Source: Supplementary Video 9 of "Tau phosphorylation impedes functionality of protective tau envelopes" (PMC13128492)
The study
The authors ask how phosphorylation of tau, a microtubule-associated protein, affects its interaction with microtubules, using purified proteins and living cells. In cells they overexpress GFP-tau alone, a truncated GFP-tau lacking the N terminus, or GFP-tau together with the kinase Cdk5 and its activator p25, used to raise tau phosphorylation.

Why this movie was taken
It is the Cdk5/p25 example in a set of three photobleaching (FRAP) movies, one per condition. A living IMCD-3 cell overexpresses GFP-tau with Cdk5/p25; the cells also carry mScarlet-tubulin, which is not shown here. The single greyscale panel is the GFP-tau signal, imaged by spinning-disk confocal microscopy at 37 °C. A small circular region (0.5 µm diameter according to the methods) is bleached at time 0; its position is not marked in the two frames checked. The printed clock runs from -9 s to 21 s over 60 frames, about 0.5 s apart. Scale bar 5 µm.

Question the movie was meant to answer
How does the GFP-tau signal in the bleached region behave over time after bleaching, compared with the rest of the cell?

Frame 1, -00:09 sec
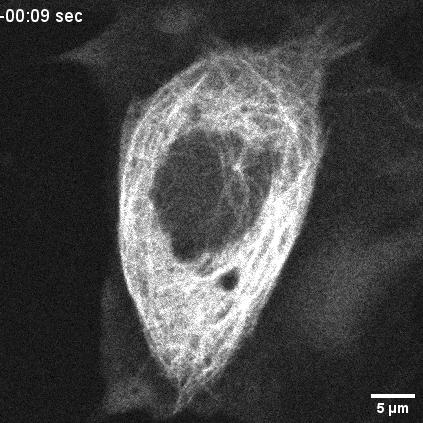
Tau in this IMCD-3 kidney epithelial cell is split between two pools: molecules bound along microtubules and molecules free in the cytosol. In other work, tau binds the lattice through its repeat region and flanking sequences, and individual molecules stay only briefly before detaching, diffusing and rebinding. Cdk5, activated by p25, adds phosphates that are generally thought to weaken this grip. Bleaching a 0.5 µm spot will test that exchange: dark GFP-tau must leave and bright GFP-tau must arrive, so the speed and extent of recovery report both diffusion and binding.

Nine seconds before the bleach, the cell still has plenty of tau on its microtubules despite the kinase, since GFP-tau outlines long filaments and bundles that sweep around the nucleus and gather at the tapered end. The haze between them probably combines free tau with filaments too crowded or out of focus to resolve. The nucleus largely excludes GFP-tau, and the fine filaments crossing it probably run over or under it, meeting at a bright focus that may be the centrosome. A small round gap nearby is probably a vacuole. Neighbouring cells are much dimmer, consistent with lower expression. This single frame cannot show how phosphorylated the tau is or how fast it exchanges.

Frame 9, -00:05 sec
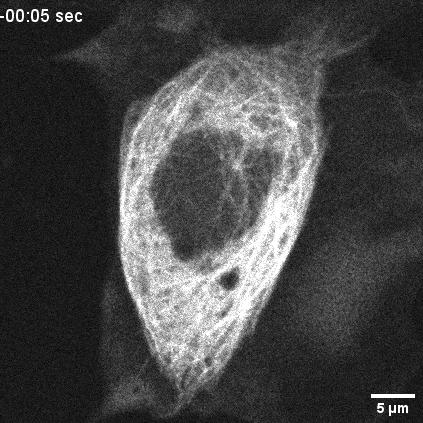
Tau holds a steady distribution between microtubules and cytosol through these four seconds before the bleach. The same GFP-tau-decorated bundles still flank the nucleus and run toward the tapered end, with no obvious overall loss of signal and no dark spot yet. This constancy does not mean the molecules are still: if tau binds and leaves at equal rates, each filament keeps its brightness while its tau is replaced, and only a bleached patch can expose that turnover.

The microtubules hardly move. The two fine strands crossing the nucleus stay about 2 µm apart, apparent changes from frame to frame being no larger than the image noise, and the bright focus where they meet stays put, as expected if it is an anchoring centre such as the centrosome. The finer meshwork in the tapered end changes a little more than the large bundles, through small shifts of filaments or of focus. Such movement matters for the coming test, because a filament sliding or bending into a small bleached spot could add signal without any tau exchange.

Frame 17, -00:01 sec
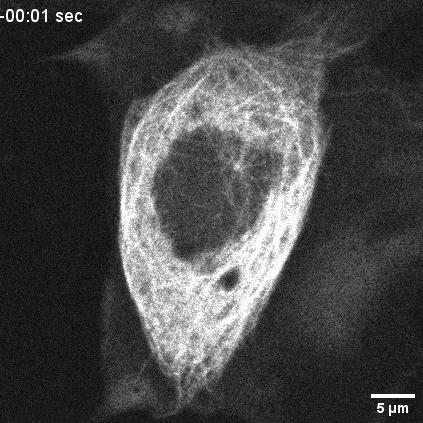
Tau stays at its steady distribution up to about a second before the bleach: GFP-tau still marks the same bundles flanking the nucleus and converging on the tapered end, and no bleached spot has appeared. Despite the raised Cdk5/p25, the bound pool shows no visible net loss over these seconds, and whole-cell signal stays within about 1%, so a sudden local drop after time zero can be credited to the laser. The rounded gap below the nucleus and the smaller one above it were already there; they are probably vacuoles or other organelles that exclude tau.

The fine microtubules over the nucleus remain as still as before. The two strands keep their spacing below the fixed bright focus, and faint filaments also fan out sideways from it, as they would from a microtubule-organizing centre. A stable array means that filament movement should add little to the recovery, at least where filaments can be resolved.

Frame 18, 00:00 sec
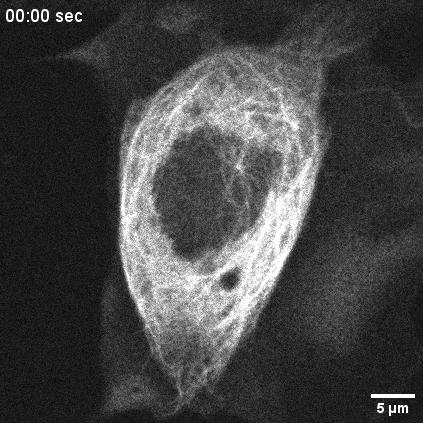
The laser has switched off most of the GFP on tau in the middle of the tapered end: the signal there falls abruptly to about a third of its earlier level between one second before zero and zero, while the bundles beside the nucleus keep theirs. The tau itself is still present; only its fluorescence is gone. Filament contrast inside the dim zone falls about as much as the overall signal, so tau on microtubules was darkened along with free tau.

The depletion is about 7 µm across at half depth and fades gradually toward the nucleus, far broader than the nominal 0.5 µm spot. Part of this is probably the laser's real footprint, since in the companion tau-alone cell the hole is also micrometres wide, about 4 µm, although sharper-edged. The extra breadth and soft edge here fit mobile tau carrying bleached molecules outward, and bright ones inward, during the pulse and before this image; differences in cell shape and thickness could contribute. Filaments along both sides of the dim zone remain visible, arguing against local microtubule collapse.

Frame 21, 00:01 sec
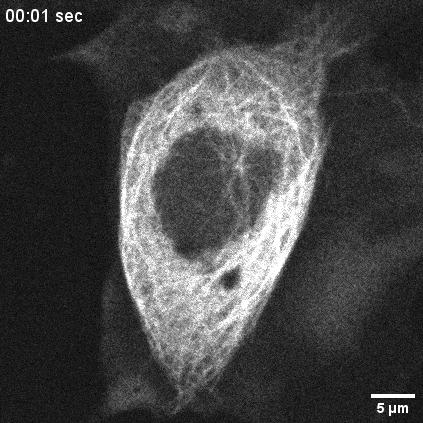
Bright tau flows back into the tapered end within about one and a half seconds, so much of the tau there is highly mobile. The centre of the bleached zone climbs from about a third to about 70% of its earlier signal, relative to the unbleached part of the cell, with a half-time near one second. The contrast has softened, but the end is still clearly dimmer than the cytoplasm around the nucleus. Because this end is almost closed off, replacement tau must come mainly from the nuclear side, while bleached molecules spread the other way: cytoplasm roughly 8 to 10 µm from the bleach centre dims by a few percent. In other cells, binding slows tau's effective diffusion about tenfold (PMC10891143), and rapid refilling over micrometres fits diffusion with such brief binding.

Filaments in the bleached zone regain contrast at about the same pace as the haze, so incoming bright tau is also replacing dark tau on microtubules. The bundles keep their courses, so filament sliding is an unlikely main source. Some GFP may also have recovered from a reversible dark state, since whole-cell signal rises slightly after the bleach. Whether Cdk5/p25 phosphorylation causes this speed needs comparison with tau alone.

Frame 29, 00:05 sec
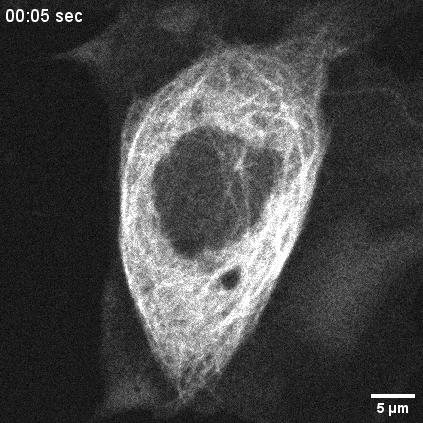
Tau continues to refill the tapered end over these four seconds, but more slowly after the rush of the first second and a half. The bleached zone rises from about 70% to about 83% of its earlier signal relative to the unbleached part of the cell, so the dark patch is gone to the eye while a shallow gradient remains, lowest toward the closed tip. Part of this tail is probably long-range mixing, as bright tau keeps arriving from around the nucleus while bleached molecules spread through the rest of the cell. Exchange of tau still bound to filaments at the bleach could add to it, and the two cannot be separated by eye.

No sharply dark stretch of filament persists, so there is no sign of a large, stably bound tau fraction here, though the remaining deficit could include a small one. The main bundles hold their courses, and the strands over the nucleus stay still below their fixed focus, so the microtubule array remains intact while its tau redistributes. How much Cdk5/p25 contributes still needs the tau-alone comparison.

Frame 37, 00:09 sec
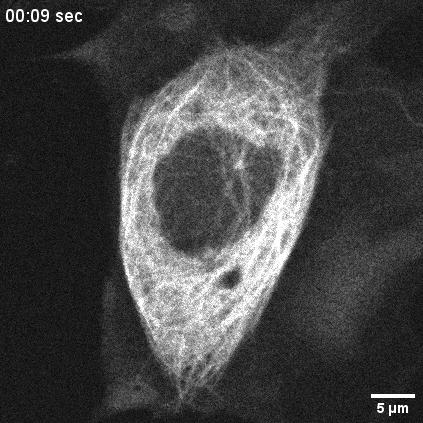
Tau redistribution has almost levelled off. Over these four seconds the bleached zone gains only about two percentage points, reaching roughly 85% of its earlier signal relative to the unbleached part of the cell, and the shallow dimming toward the closed tip persists. The fast phase was therefore essentially over by about five seconds. The shortfall is partly unavoidable, because the laser removed several percent of the cell's fluorescence for good; the rest could reflect slow mixing along a long cell, a small slowly exchanging bound pool, or both. No dark filament stretch marks such a pool, and most tau is presumably still binding and leaving, with its turnover hidden again where bleached and bright molecules have mixed.

The large bundles keep their courses, while the finer meshwork in the tapered end gradually changes its pattern, through filament or focus shifts, which makes small differences in brightness there hard to credit to tau exchange. Over the nucleus, the two fine strands remain about 2 µm apart below their fixed focus.

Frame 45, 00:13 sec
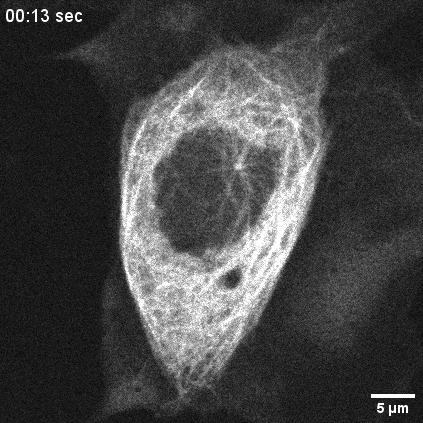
Tau changes little through 13 seconds, creeping rather than stopping dead. The bleached zone as a whole rises another percent or two, to about 87% of its earlier signal relative to the unbleached part of the cell, while its innermost part stays near 85%; no dark stretch of filament appears. This long shallow tail supports the view that most tau reaching the bleached area exchanges within seconds, with a minor remainder set by slow mixing along the cell, a slowly exchanging bound fraction, or shifts in the meshwork. Any slight dimming shared by the whole cell would probably be bleaching from imaging rather than loss of tau.

The fine microtubules over the nucleus keep their arrangement below the fixed focus. Faint GFP-tau-decorated filaments fan sideways from that point, as they have since before the bleach, giving it a star-like look. A persistent radial fan supports the guess that it is a centrosome or similar organizing centre, and its constancy shows no growth or added tau binding there.

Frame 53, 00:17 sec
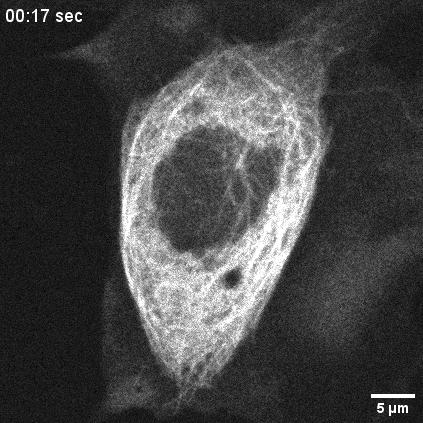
Tau keeps its slow tail through 17 seconds. GFP-tau in the bleached zone edges up to about 89% of its earlier signal relative to the unbleached part of the cell, still slightly below the cytoplasm around the nucleus, and no dark filament stretch emerges. About twelve seconds of near-stability after the early refilling makes a large, slowly exchanging bound pool unlikely, though a small one remains possible. It does not mean tau has left the microtubules: the decorated bundles persist, so rapid exchange and substantial binding can coexist.

Over the nucleus, the two strands keep the same narrow loop below their meeting point, and the sideways filaments remain faintly present. The short strand linking that point to the notch in the nuclear edge stands out more clearly than before, probably because it or the nuclear edge shifts slightly relative to the focal plane; more tau binding cannot be excluded. The pattern leaves the centrosome identity plausible but unproven without a centrosome marker.

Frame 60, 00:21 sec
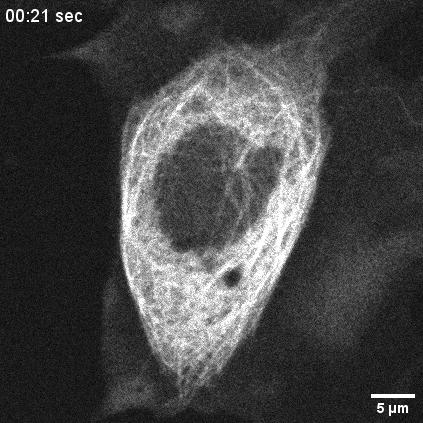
Tau finishes the recording on its slow tail: after 21 seconds GFP-tau in the bleached zone has reached about 90% of its earlier signal relative to the unbleached part of the cell, its innermost part about 86%, and no dark filament stretch has emerged. Most of the recovery came in the first second and a half, with a smaller phase to about five seconds and little after. With Cdk5/p25 present, most tau here behaves as a mobile pool that diffuses freely and binds only briefly, while the persistent bundles show that microtubules stay decorated. The companion tau-alone cell recovers more slowly, to only about 60%, so the direction fits weaker binding after phosphorylation, but one cell each, differing in shape and expression, cannot settle the cause.

Over the nucleus, the two fine strands still enclose the same narrow loop below their meeting point. Above it, the short strand into the notch in the nuclear edge is at its clearest. This keeps two readings open: a centrosome, or a point where a microtubule bundle splits as it crosses a nuclear groove. The nuclear outline itself has shifted slowly since the start, its edge nearest the tapered end drawing back by up to about 1 µm without a clear change in area.

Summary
Tau in this IMCD-3 cell divides between microtubules and cytosol, and rapid exchange lets filaments stay decorated while their molecules are replaced. From -9 to -1 s, GFP-tau steadily marked bundles flanking the nucleus and converging on the tapered end, despite Cdk5/p25 overexpression. At 0 s the laser cut GFP-tau to about a third at the centre of a zone roughly 7 µm wide in the tapered end, on filaments as well as in the haze; a wide laser footprint and tau spreading during the pulse probably both contributed. Bright tau brought the zone back to about 70% by 1.5 s and about 83% by 5 s, relative to the unbleached part of the cell. It then crept to about 90% by 21 s, leaving a shallow deficit toward the closed tip but no dark filament stretch. Filament contrast first returned together with the haze, so bound tau was replaced too. The large bundles kept their courses and the fine microtubules over the nucleus stayed still, so moving filaments are an unlikely main source of recovery. The pattern fits diffusion combined with brief binding; in neuron-like cells, tau has been reported to dwell on microtubules for only about 40 ms (PMC10863257). Binding times were not visible here.

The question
Answered for this cell. GFP-tau in the bleached region drops at 0 s, recovers with a half-time of about 1 s, and reaches roughly 85-90% of its earlier level by 21 s, while distant bundles keep their signal. Recovery is fast but not complete: the laser removed several percent of the cell's fluorescence, and slow mixing or a small slowly exchanging pool could explain the rest. The intended 0.5 µm spot cannot be separated from the much wider bleached zone. In the companion movies measured the same way, the tau-alone cell recovers more slowly (half-time about 2.4 s) and only to about 60%, while the cell with tau lacking the N terminus recovers much like this one. This fits weaker microtubule binding after phosphorylation, but it is one cell per condition, with different shapes and expression, so cause needs the averaged curves.

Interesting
Tau depletion was already micrometres wide at 0 s, wider and softer-edged here than in the tau-alone cell (about 4 µm). The laser's footprint sets part of this and mobile tau probably the rest, so the earliest exchange is missed (moderately sure). Bleaching fixed cells would reveal the true footprint, and faster imaging or fluorescence correlation spectroscopy would measure diffusion.

Tau-decorated bundles persist while their tau appears to turn over quickly. Many brief contacts may maintain the bundles, or the microtubules may be stable independently of tau (moderately sure of persistence, unsure of cause). Bleaching GFP-tau and mScarlet-tubulin together, then comparing bundle stability in nocodazole with and without GFP-tau, would help separate these.

Fine microtubules meet at one fixed point over the nucleus throughout, with a faint sideways fan and a strand into a nuclear notch that becomes clearer by 21 s. This could be a centrosome or a bundle splitting along a nuclear groove (unsure). Z-stacks with γ-tubulin and lamin markers would distinguish them, and EB3 comets would show whether microtubules grow from this point.

